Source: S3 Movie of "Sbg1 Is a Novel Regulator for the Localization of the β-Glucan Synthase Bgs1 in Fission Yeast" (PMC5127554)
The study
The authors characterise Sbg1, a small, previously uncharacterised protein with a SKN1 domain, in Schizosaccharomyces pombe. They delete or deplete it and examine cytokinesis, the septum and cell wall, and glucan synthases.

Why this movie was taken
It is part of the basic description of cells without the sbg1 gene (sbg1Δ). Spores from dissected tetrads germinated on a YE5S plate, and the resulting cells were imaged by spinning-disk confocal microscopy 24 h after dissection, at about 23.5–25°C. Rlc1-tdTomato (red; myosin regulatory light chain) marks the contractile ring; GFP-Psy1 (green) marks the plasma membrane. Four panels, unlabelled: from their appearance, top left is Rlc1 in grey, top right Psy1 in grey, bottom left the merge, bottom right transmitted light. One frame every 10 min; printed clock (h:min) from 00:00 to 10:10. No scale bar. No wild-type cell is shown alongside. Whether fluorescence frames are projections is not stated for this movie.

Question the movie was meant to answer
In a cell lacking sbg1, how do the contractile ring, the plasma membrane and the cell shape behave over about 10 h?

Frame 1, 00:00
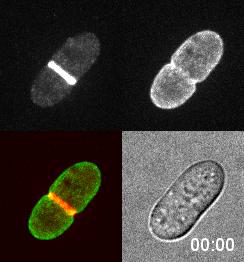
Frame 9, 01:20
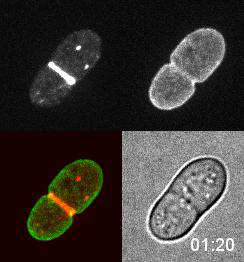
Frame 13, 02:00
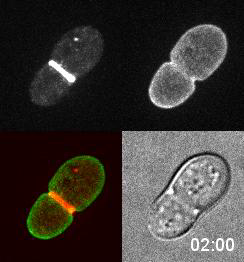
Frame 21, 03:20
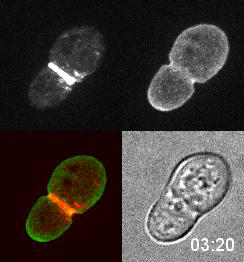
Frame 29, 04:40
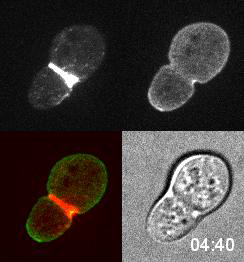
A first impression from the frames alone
Only one half of an undivided cell swells, with a sharp boundary at the ring. In the frames the larger half goes from a blunt cylinder to nearly a sphere, mostly by widening and mainly before about 04:40. The smaller half keeps almost the same outline. Psy1 shows no closing sheet, so the halves probably share cytoplasm and turgor (inference). Equal pressure with unequal expansion implies that the two walls differ in strength or in delivery of growth machinery, and that the division site acts as a wall-domain boundary without being closed. Loss of polarity on one side and weak glucan on one side would look the same.

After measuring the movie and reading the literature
Only one half of an undivided cell swells
In one fission yeast cell whose division ring is stuck, one half balloons to nearly a sphere over about five hours while the other barely changes; the same clear pattern was measured in 2 of 4 mutant cells filmed, and why is untested.

What was not tested comes first. Whether the two halves share cytoplasm and pressure, whether their walls differ, and which half came from the spore cannot be measured in these movies. The cause is therefore open.

The one-sided swelling itself is real. Outlining the plasma membrane in all 62 frames and cutting at the neck, the larger half gains 64% in projected area, mostly by widening (42.9 to 63.7 px), with 82% done by 04:40. The smaller half gains about 5-8% early and is then flat. At 5-10 px from the ring the swelling side widens by 7-11 px and the other side by 1 px or less; the neck stays at about 36 px. Both halves were equally wide at the start, so the swelling half was not simply the wider one. The flat half is an internal control against focus, bleaching and threshold errors.

It is clear in 2 of 4 sbg1Δ cells. In sorbitol (S2) the round half grows while its rod-shaped partner does not. S6 is mixed: the lower half widens more, but both extend tips. S1 goes against it: 20% and 18% by 150 min, against 34% and 8% here. One-sided shapes also recur in the source's figures (S2A, S2B, S4A, 4B, 5A, S6C). The text read says only that cells lost polarity and became swollen, and width was measured per cell. So the shape is pictured there but not measured by half.

The first reader's argument needs equal pressure in both halves. A ring that never constricts, joint collapse in S1, synchronous Rlc1 reassembly in S2 and a report of no septum favour it. But S1 is the cell that swelled equally, late S2 shows a dark gap at the neck, S3 shows a line and wedges there, Rlc1 background differs between halves, and the source says cells arrest with septa. A projected ring cannot be told from a membrane sheet. Two closed compartments therefore remain a serious rival.

The likeliest account is loss of polarised growth in a glucan-synthase-defective cell, of a kind already known, made one-sided by a difference between halves. Even this is imperfect: Bgs1 depletion alone keeps polarity, and Bgs4 and Ags1 stay localised after Sbg1 depletion. Germling history is a plausible source of the difference, since the spore's outer wall breaks at one site and one young germling is egg-shaped, but no spore remnant is visible here. One-ended growth after failed cytokinesis is weaker.

Deciding tests: bleach a free cytoplasmic protein in one half, label the spore wall before outgrowth, and score many cells for which half swells.

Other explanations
(1) Germling history as the CAUSE of the difference, about 0.4 (compatible with the main explanation): spore-derived body and germ tube inherit different walls; the outer spore wall ruptures at one site (review). For: an sbg1Δ germling starts egg-shaped with the ring between wide and tapered ends (1 cell, Fig 4A). Against: in S3 both halves start equally wide and no spore collar is seen. Untested. (2) One-ended growth after failed cytokinesis, about 0.2: known bias in fic1Δ and other late-cytokinesis mutants. Against: that concerns new ends made by division, whereas both outer ends here are on opposite sides of the ring; S6 and Fig S4A show both halves extending. (3) A closed septum and two cells with different turgor or growth state, about 0.3: neck line, wedges, late S2 gap and 'arrested with septa' favour it; the wide ring and the no-septum report oppose it. (4) Chance variation between cells, about 0.15: S1 is equal and S6 mixed; but one-sided shapes recur in stills. (5) Imaging artefact, below 0.03. These overlap and do not sum to one.

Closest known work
Nearest: PMC5127554 (source, opened): same cells; swelling and polarity loss stated and one-sided shapes pictured. What is left as new is only the per-half growth curve, the sharp limit at the ring, and the count of 2 clear of 4 cells. PMC5066963 (opened, passages): sbg1Δ germlings rounded, swollen, multinucleate, no septum; no half-by-half difference in the passages read. PMC11326927 (opened, passages): Bgs1 depletion alone keeps polarity; with Tea1-Tea4 loss gives whole spherical cells with Bgs4 and Ags1 spread; whole cells, not one half. PMC4489101 (opened, passages): Bgs1/Pxl1 loss, open septa, Rlc1 strands, swelling; not one-sided in the passages read. PMC3475658 (opened, passages): persistent division machinery biases to one-ended growth; concerns new ends. PMC12109108 (review, opened, passages): single rupture of the outer spore wall and monopolar outgrowth. PMC8706178 and PMC3892166 seen only in search results. Bonazzi 2014 not opened.

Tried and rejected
Psy1 neck band as a test for a closed septum: a projected cortical ring gives the same band, undecided. Rlc1 background per half as a continuity test: in S3 the large half is 25-31 and the small half 11-23 above background, the ratio rising from about 1.2 to about 1.9 (up to 2.7 in one frame); in S2 the round half is about 1.7-2.1 times the rod. This difference goes against free mixing at face value, but thickness and strands confound it. Automatic outlines fail in several S2 frames; only checked frames are cited. The S6 neck split jumps in some frames; only maximum widths used. No spore-wall collar seen in transmitted light, at low resolution. An earlier draft gave S3 growth at 160 min as about 40% and 7%; replaced by measured frame-16 values.

